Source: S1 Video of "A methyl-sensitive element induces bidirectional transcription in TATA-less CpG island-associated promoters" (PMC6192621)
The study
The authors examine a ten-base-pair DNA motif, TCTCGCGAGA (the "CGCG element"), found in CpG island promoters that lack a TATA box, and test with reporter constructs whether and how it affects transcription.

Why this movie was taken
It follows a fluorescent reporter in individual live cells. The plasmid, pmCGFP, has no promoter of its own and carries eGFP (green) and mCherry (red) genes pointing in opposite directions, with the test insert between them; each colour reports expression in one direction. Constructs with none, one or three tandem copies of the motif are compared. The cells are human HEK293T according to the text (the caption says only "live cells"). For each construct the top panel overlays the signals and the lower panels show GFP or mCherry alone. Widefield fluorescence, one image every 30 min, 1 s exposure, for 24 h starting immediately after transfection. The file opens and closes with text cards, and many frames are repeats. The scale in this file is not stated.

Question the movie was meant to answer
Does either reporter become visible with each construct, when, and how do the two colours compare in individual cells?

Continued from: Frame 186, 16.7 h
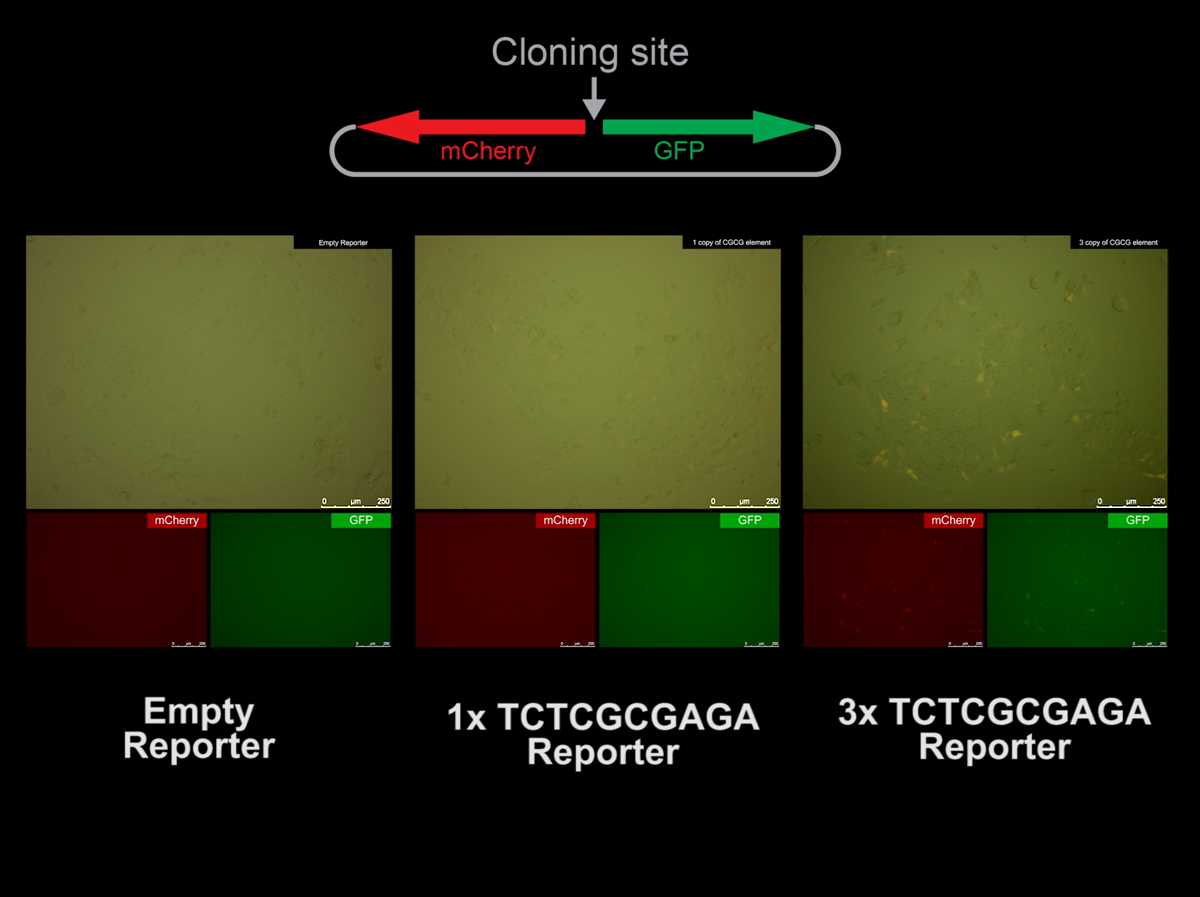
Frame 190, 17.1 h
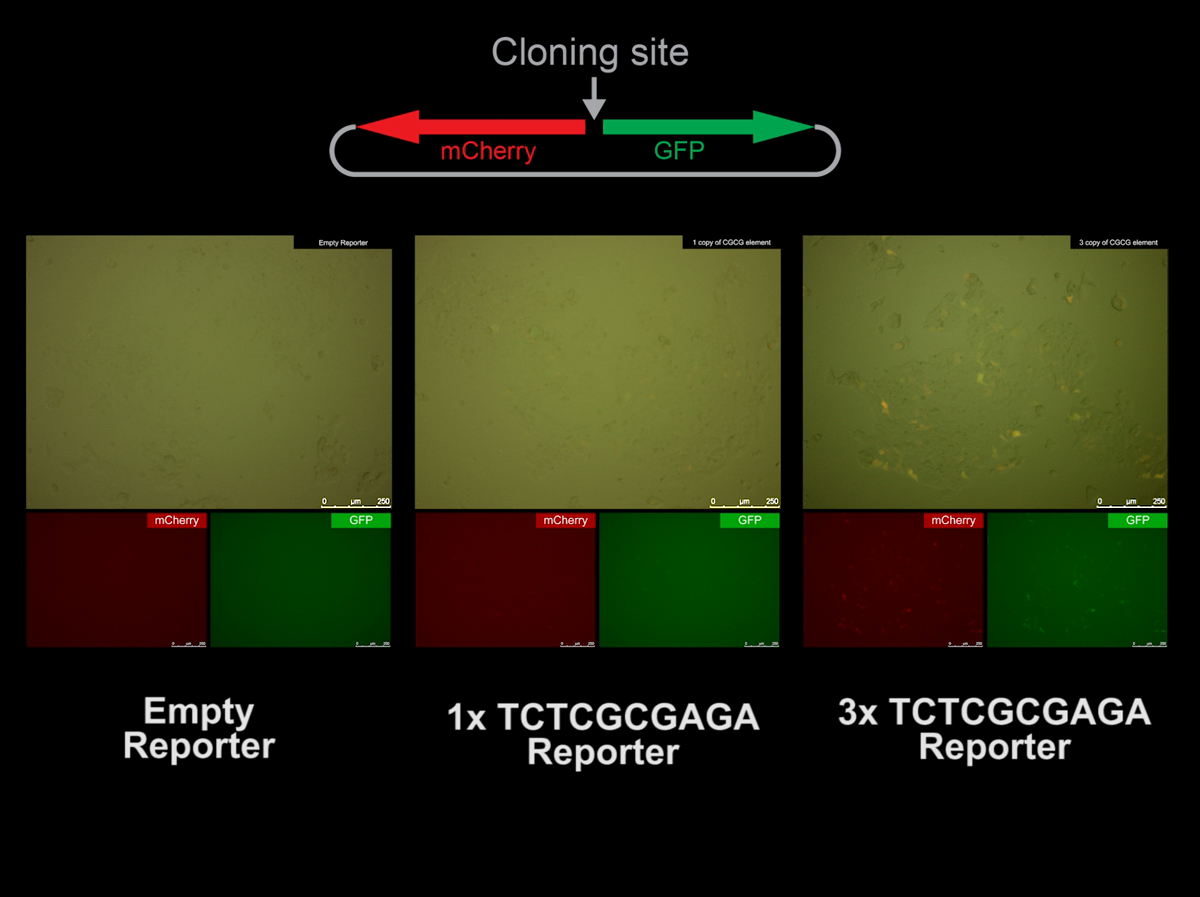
The three-copy cells keep accumulating both reporters, at similar pace. A few more points stand out in each panel, and the brightest mCherry-leaning cell and the balanced cell across the broad central sheet gain modestly. The same insert is therefore feeding transcription both ways in these cells, with stable proteins still adding up.

The balance stays uneven between cells. The GFP-leaning cell near the sheet's middle brightens in both reporters and keeps its thin process, and its two signals remain about equal. Another cell, in the group toward the scale bar, has a similarly GFP-leaning tint. Such differences, held over successive images, fit cell-specific mRNA or protein output better than noise.

One-copy cells also gain: about ten are now distinct in mCherry, most with GFP matches, spread through both main parts of the sheet. The cell beside the large round body is still present and somewhat brighter. This strengthens the case that a single motif drives weak output in both directions. Empty-reporter cells show no gain.

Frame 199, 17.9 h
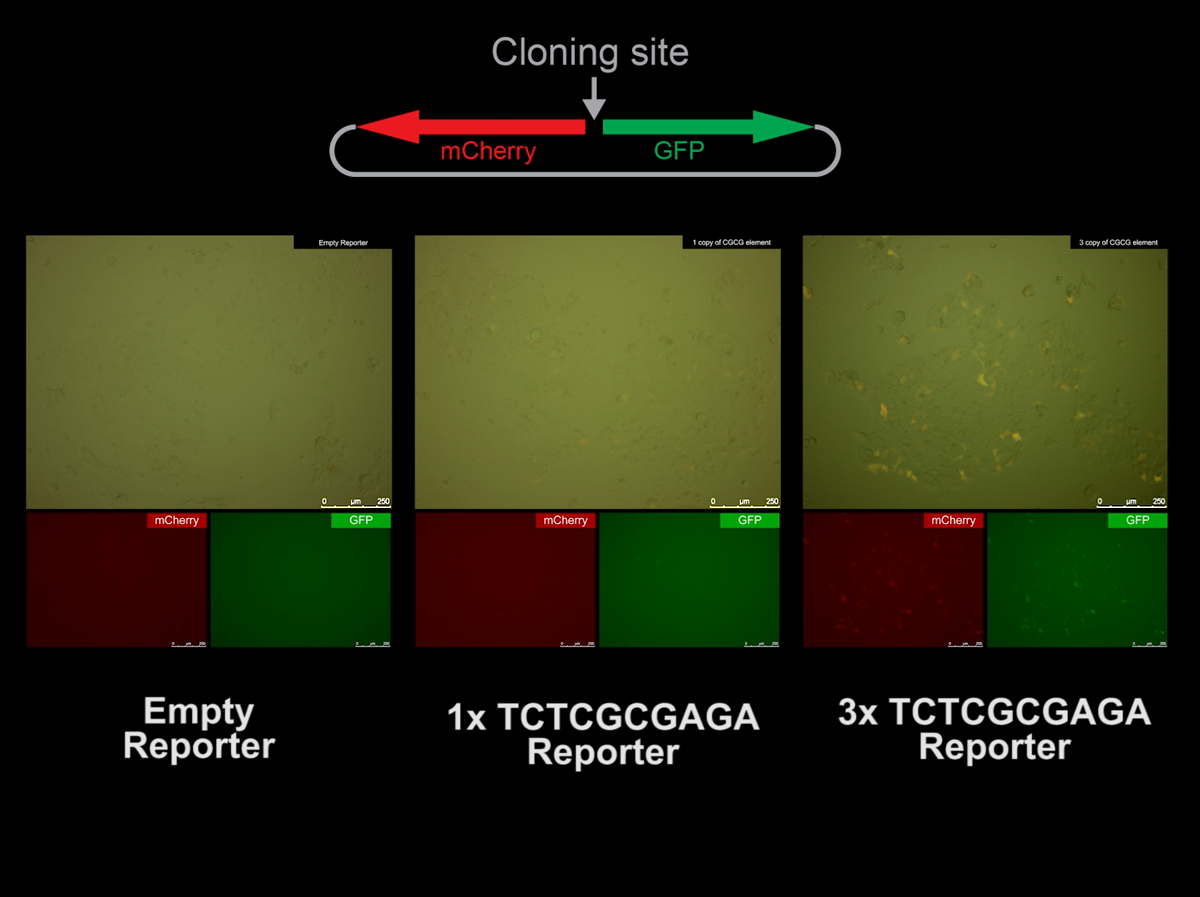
The three-copy cells keep adding to their stores of both reporters. The GFP-leaning cell near the middle of the broad central sheet brightens, its body becomes crescent-shaped, and its thin process bends. Its mCherry grows faster than its GFP, so its early GFP bias is shrinking. Slower maturation or later accumulation of mCherry would produce this, and so would a shift in transcription; either way, both sides of its insert are transcribed. The brightest mCherry-leaning cell and the balanced cell across the sheet persist in both panels. A cell at the field's edge, away from the scale bar, becomes conspicuous by the end; it has moved into view and may also be gaining protein.

One-copy cells continue to catch up, with about fifteen distinct in mCherry and many matched in GFP. The large round body now has a distinct GFP signal in its interior with little mCherry there, while the cell hugging it glows in mCherry. At about 60 µm the body is too large for a typical single HEK293T cell, so it may be a rounded cluster; autofluorescence of dying cells is not excluded. Empty-reporter cells show no gain, consistent with dependence on the motif.

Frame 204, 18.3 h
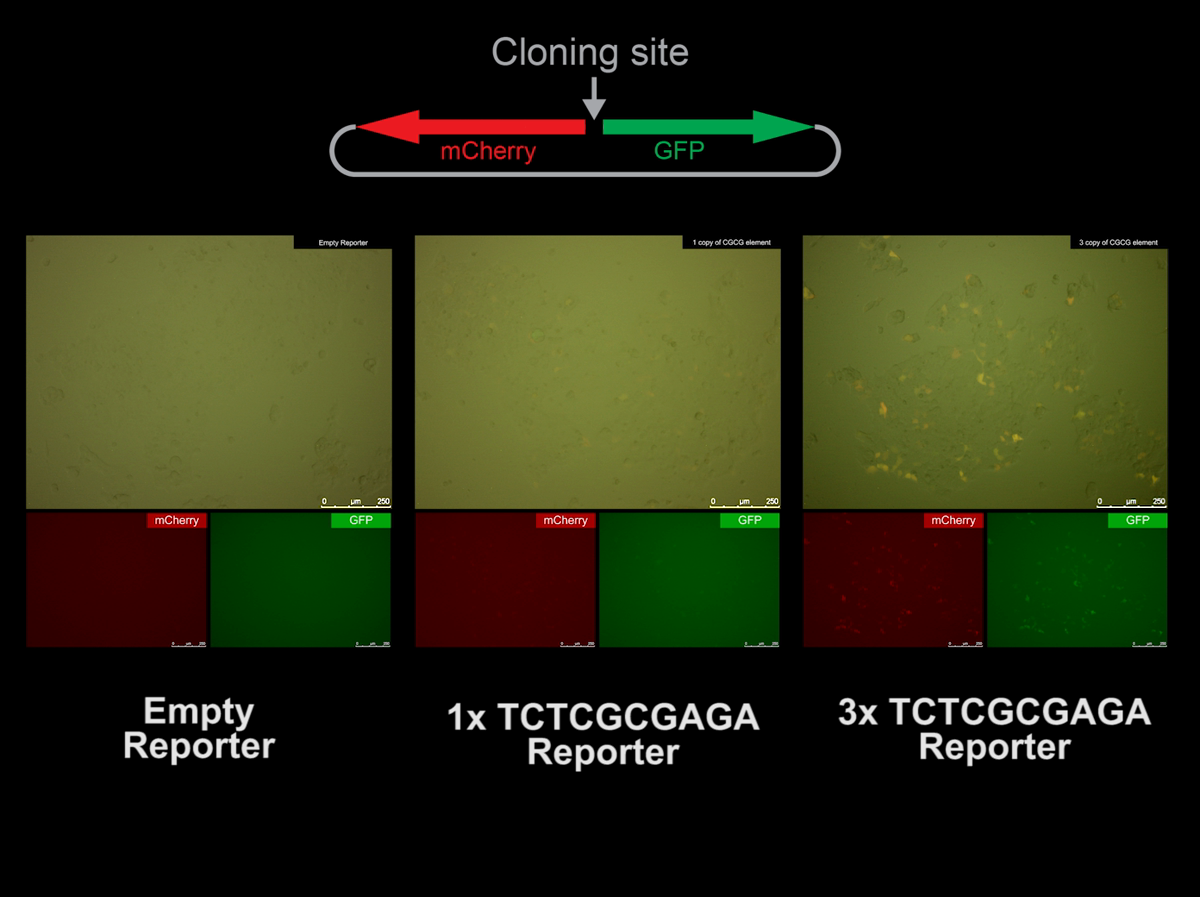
The three-copy cells sustain output in both directions, with small gains in established cells and more cells crossing threshold; about sixty are now distinct in each panel. The cell near the middle of the broad central sheet keeps its curved body and thin process. Its GFP is now only moderately high relative to mCherry for this population, so its early bias has largely faded. Beside the balanced cell across the sheet, a small neighbour becomes more distinct and an elongated cell broadens and brightens; continued synthesis probably contributes, though spreading or focus could also change their apparent brightness. The conspicuous cell at the field's edge remains, which favours real expression over a passing fluctuation.

One-copy cells show more points, over twenty in mCherry, most of them with GFP matches. Several lie well inside the field and they appear without a general sharpening of outlines, so weak single-motif activity in both directions is now well supported. The large round body keeps its GFP, with the mCherry cell still beside it. Empty-reporter cells show no gain.

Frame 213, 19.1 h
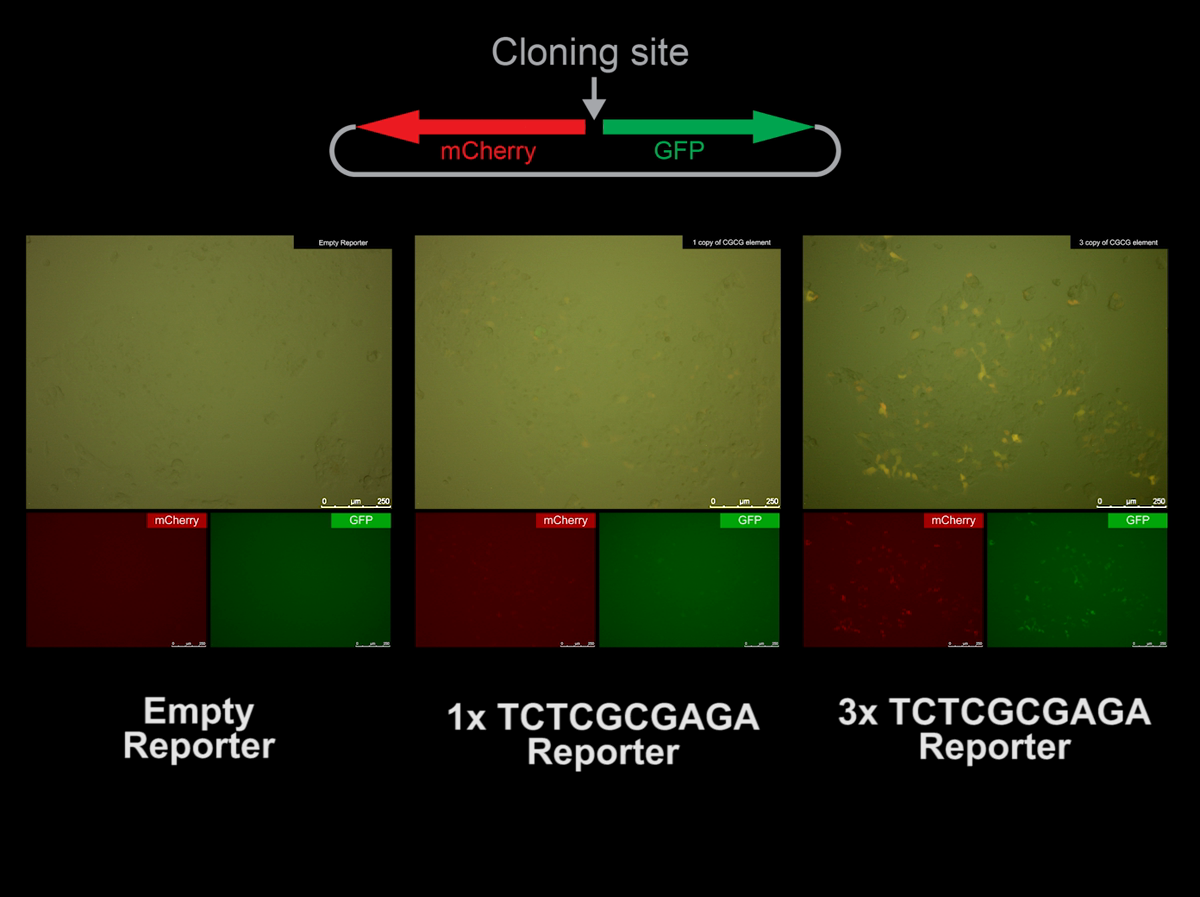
The three-copy cells keep accumulating both reporters, now with gains across much of the population. Along the lower margin of the broad central sheet, a cluster of glowing cells becomes denser, with matched mCherry and GFP points. More GFP-leaning cells also stand out in the neighbouring sheet and in the group toward the scale bar. This suggests that cells with lower plasmid dose or later nuclear entry are catching up, while early expressers persist.

These expressing cells are alive and motile. The cell near the sheet's middle changes from a curved to a longer, wedge-shaped body, and its process straightens, probably by actin-driven extension. The cell at the field's edge brightens as more of it moves into view.

One-copy cells hold or gain in both reporters. Most of the two dozen or so distinct in mCherry have a GFP match, the brightest lying toward the scale bar and leaning toward mCherry. The large round body's GFP becomes brighter still. A single motif therefore probably drives transcription both ways, at lower output than three. Empty-reporter cells show no gain.

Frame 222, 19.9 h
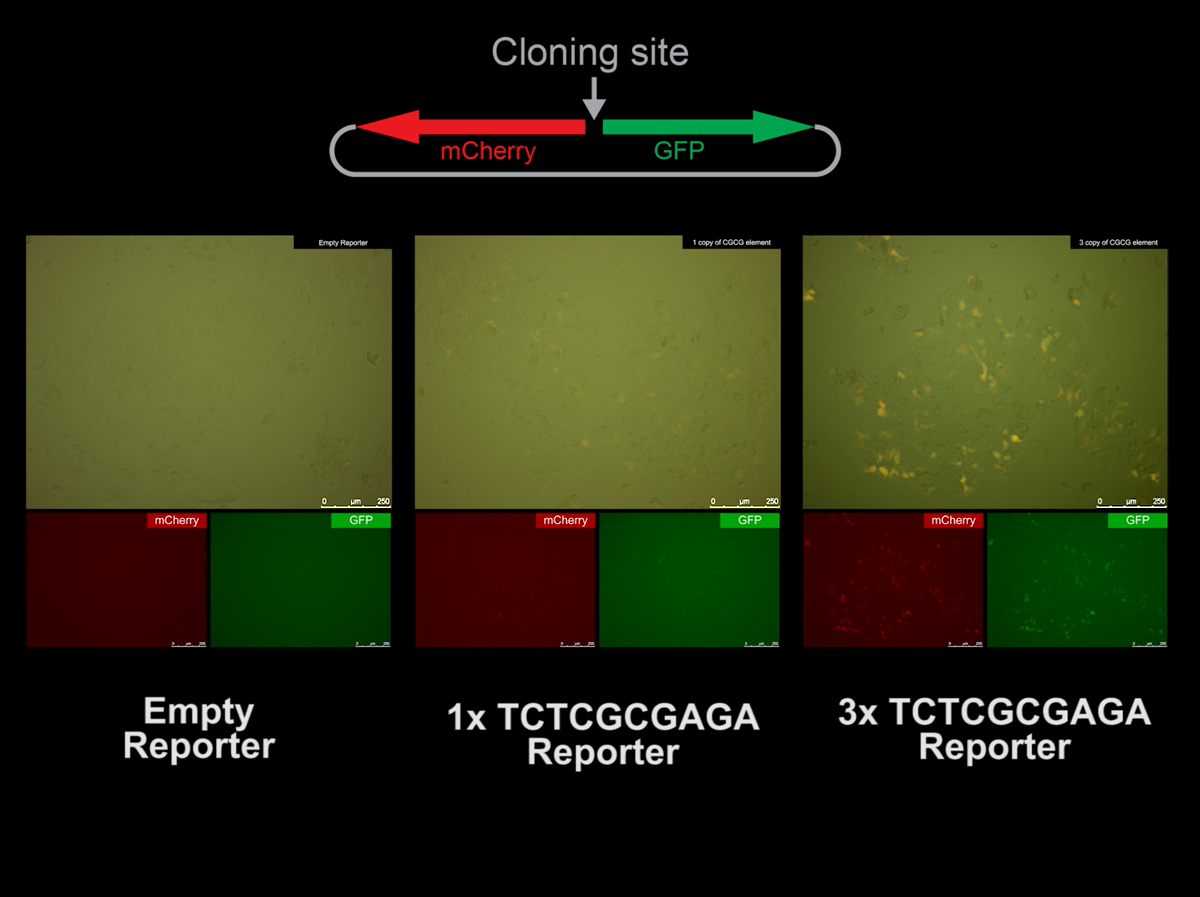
The three-copy cells keep filling with both reporters; established expressers gain gradually, and more cells join to make about eighty distinct in mCherry, nearly all with GFP matches. The cluster along the lower margin of the broad central sheet brightens, as expected from ongoing motif-driven transcription feeding stable proteins. In the neighbouring sheet, small GFP-leaning spots give way to a larger, brighter body, probably a cell spreading or neighbours coming together as protein accumulates. The cell near the middle of the central sheet keeps its long process, so its extension is more than a brief protrusion, and its tint no longer separates it clearly from its neighbours.

In the one-copy field, a cell on the lower side of the sheet becomes rounder and brighter in mCherry and also gains GFP. Nearly thirty cells there are distinct in mCherry, and most have GFP matches. A single motif therefore supports transcription in both directions, with even the brightest cells reaching no more than about a third of the brightest three-copy signal above background. The large round body remains GFP-positive. Empty-reporter cells show no gain; their one mCherry-only spot is unchanged.

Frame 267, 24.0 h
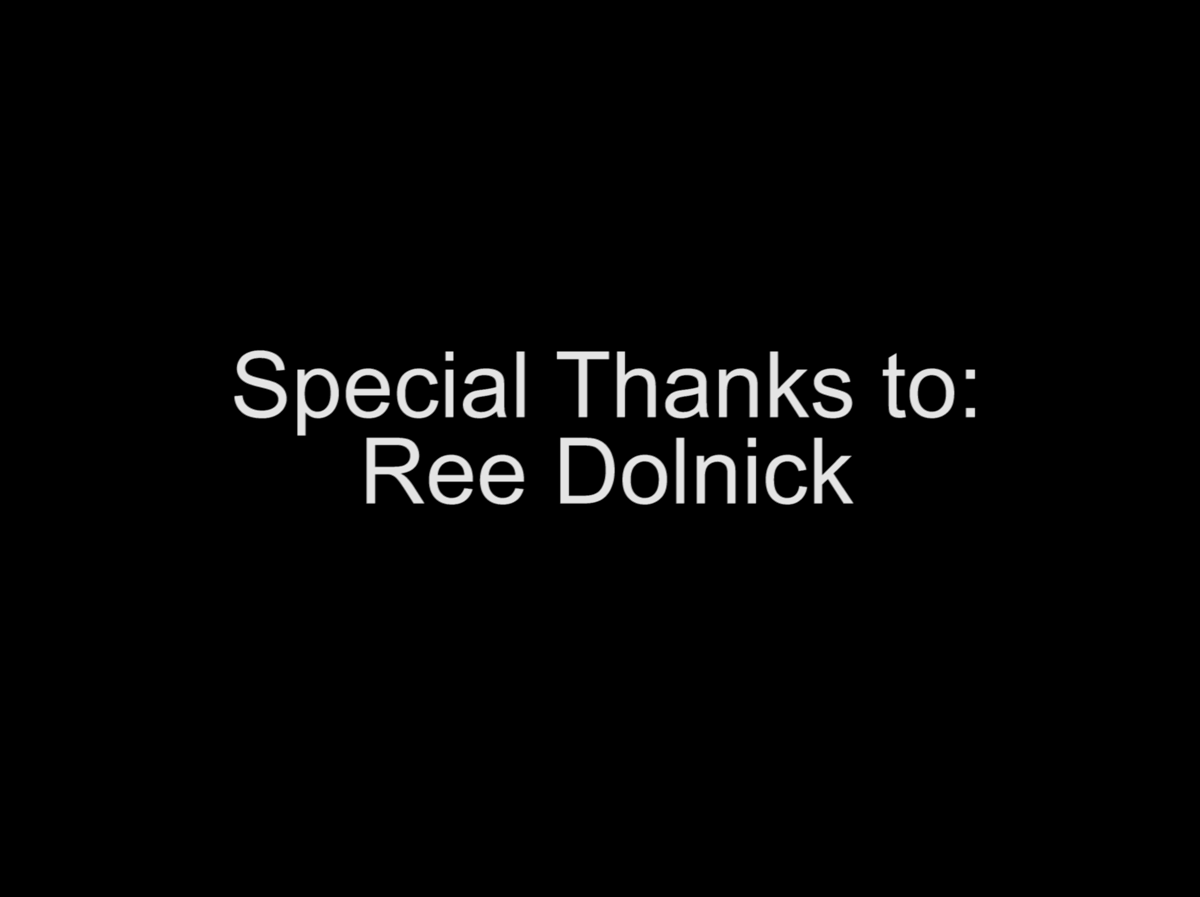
The cells are no longer shown: a closing credit replaces them. The last image of the cells, reached at 19.9 h, was held unchanged until this card, so whether reporter output later rose, levelled off or fell cannot be read.

By that image, three-copy cells had built up both mCherry and eGFP in most of the glowing cells, with a ratio that varied about threefold or more between bright cells. Tandem motifs therefore probably recruit the transcription machinery strongly enough to drive both directions without another promoter in the insert. One-copy cells glowed later and more weakly, but also in both reporters: most cells distinct in mCherry had a GFP match. So one copy is probably enough for weak output both ways. Empty-reporter cells stayed without reporter signal, apart from one dim mCherry-only spot in a cell clump that did not build up as reporter protein did and is probably autofluorescent.

This ordering fits dependence on motif number, but one field per construct, without a transfection control, cannot exclude differences in plasmid delivery or cell density.

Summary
HEK293T cells glow only after plasmid reaches the nucleus, polymerase II starts near the insert, and the reporter proteins are made and mature. Because both proteins are stable, the signal records accumulated output. Cells of all three constructs looked dark at first. The first three-copy cell rose above background in mCherry about 11 images after the first, and two cells showed both mCherry and GFP one image later. Numbers then grew cell by cell, to about 12 by 13.4 h, 30 by 15.9 h and 80 in the last image (labelled 19.9 h), nearly all with both reporters. Plasmid dose and nuclear entry probably set each cell's schedule. One-copy cells followed about 12 images later: a first mCherry cell at 14.6 h, paired mCherry and GFP in a few cells by 15.9 h, and nearly 30 cells at the end, most with both but much dimmer. Empty-reporter cells stayed without reporter; one dim mCherry-only spot was present from early on, levelled off, and is probably autofluorescence. Cells in all fields kept reshaping, and the three-copy sheets spread and narrowed the gap between them. The labels are nominal: the title card fills the first 5.3 h and the last image is held to 24 h. The 37 distinct images span 18 h at the stated 30 min each, putting the first three-copy cell near 5.5 h and the first one-copy cell near 11.5 h after imaging began; if they span 24 h, each step is 40 min.

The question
Largely answered. With three copies, both reporters become visible within about one image of each other, and nearly every glowing cell has both. Their ratio varies about threefold or more between bright cells, which simple bleed-through would not produce. With one copy, both reporters also become visible, later and with the brightest cells no more than about a third as far above background. With no copy, neither reporter is detected. Raw brightness does not rank the two directions, because fluorophores, maturation and background differ. One field per construct, without a transfection, density or single-colour control, leaves the copy-number comparison suggestive.

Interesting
1. Three-copy cells differ in reporter balance, and one cell near the middle of the central sheet began with more GFP than mCherry signal, then drifted toward the population as mCherry caught up. Slower mCherry maturation, or transcription that starts in one direction and evens out, could explain this. High confidence in the variation, low in the cause. Test with destabilised reporters, swapped fluorophores, single-colour controls and two-colour RNA FISH.

2. One copy works in both directions but later and more weakly than three. BANP binds this motif and can activate genes through CGCG sites (PMC10206803); tandem sites could bind it cooperatively, or merely add up, and slow crossing of a threshold could exaggerate the gap. Moderate confidence in the difference, low in the mechanism. Test one to six copies and varied spacing with a co-transfected reference reporter, flow cytometry, and BANP depletion and ChIP.

3. Three-copy cells reach visibility at different times, often in clusters or close pairs. In HeLa and U2OS cells, transfected plasmid was expressed only after mitosis (PMC8776997), so daughters may light up together; alternatively, neighbours may receive the same transfection complexes. Low confidence, as no division was resolved. Test with labelled plasmid, a nuclear marker, lineage tracking and cell-cycle arrest.

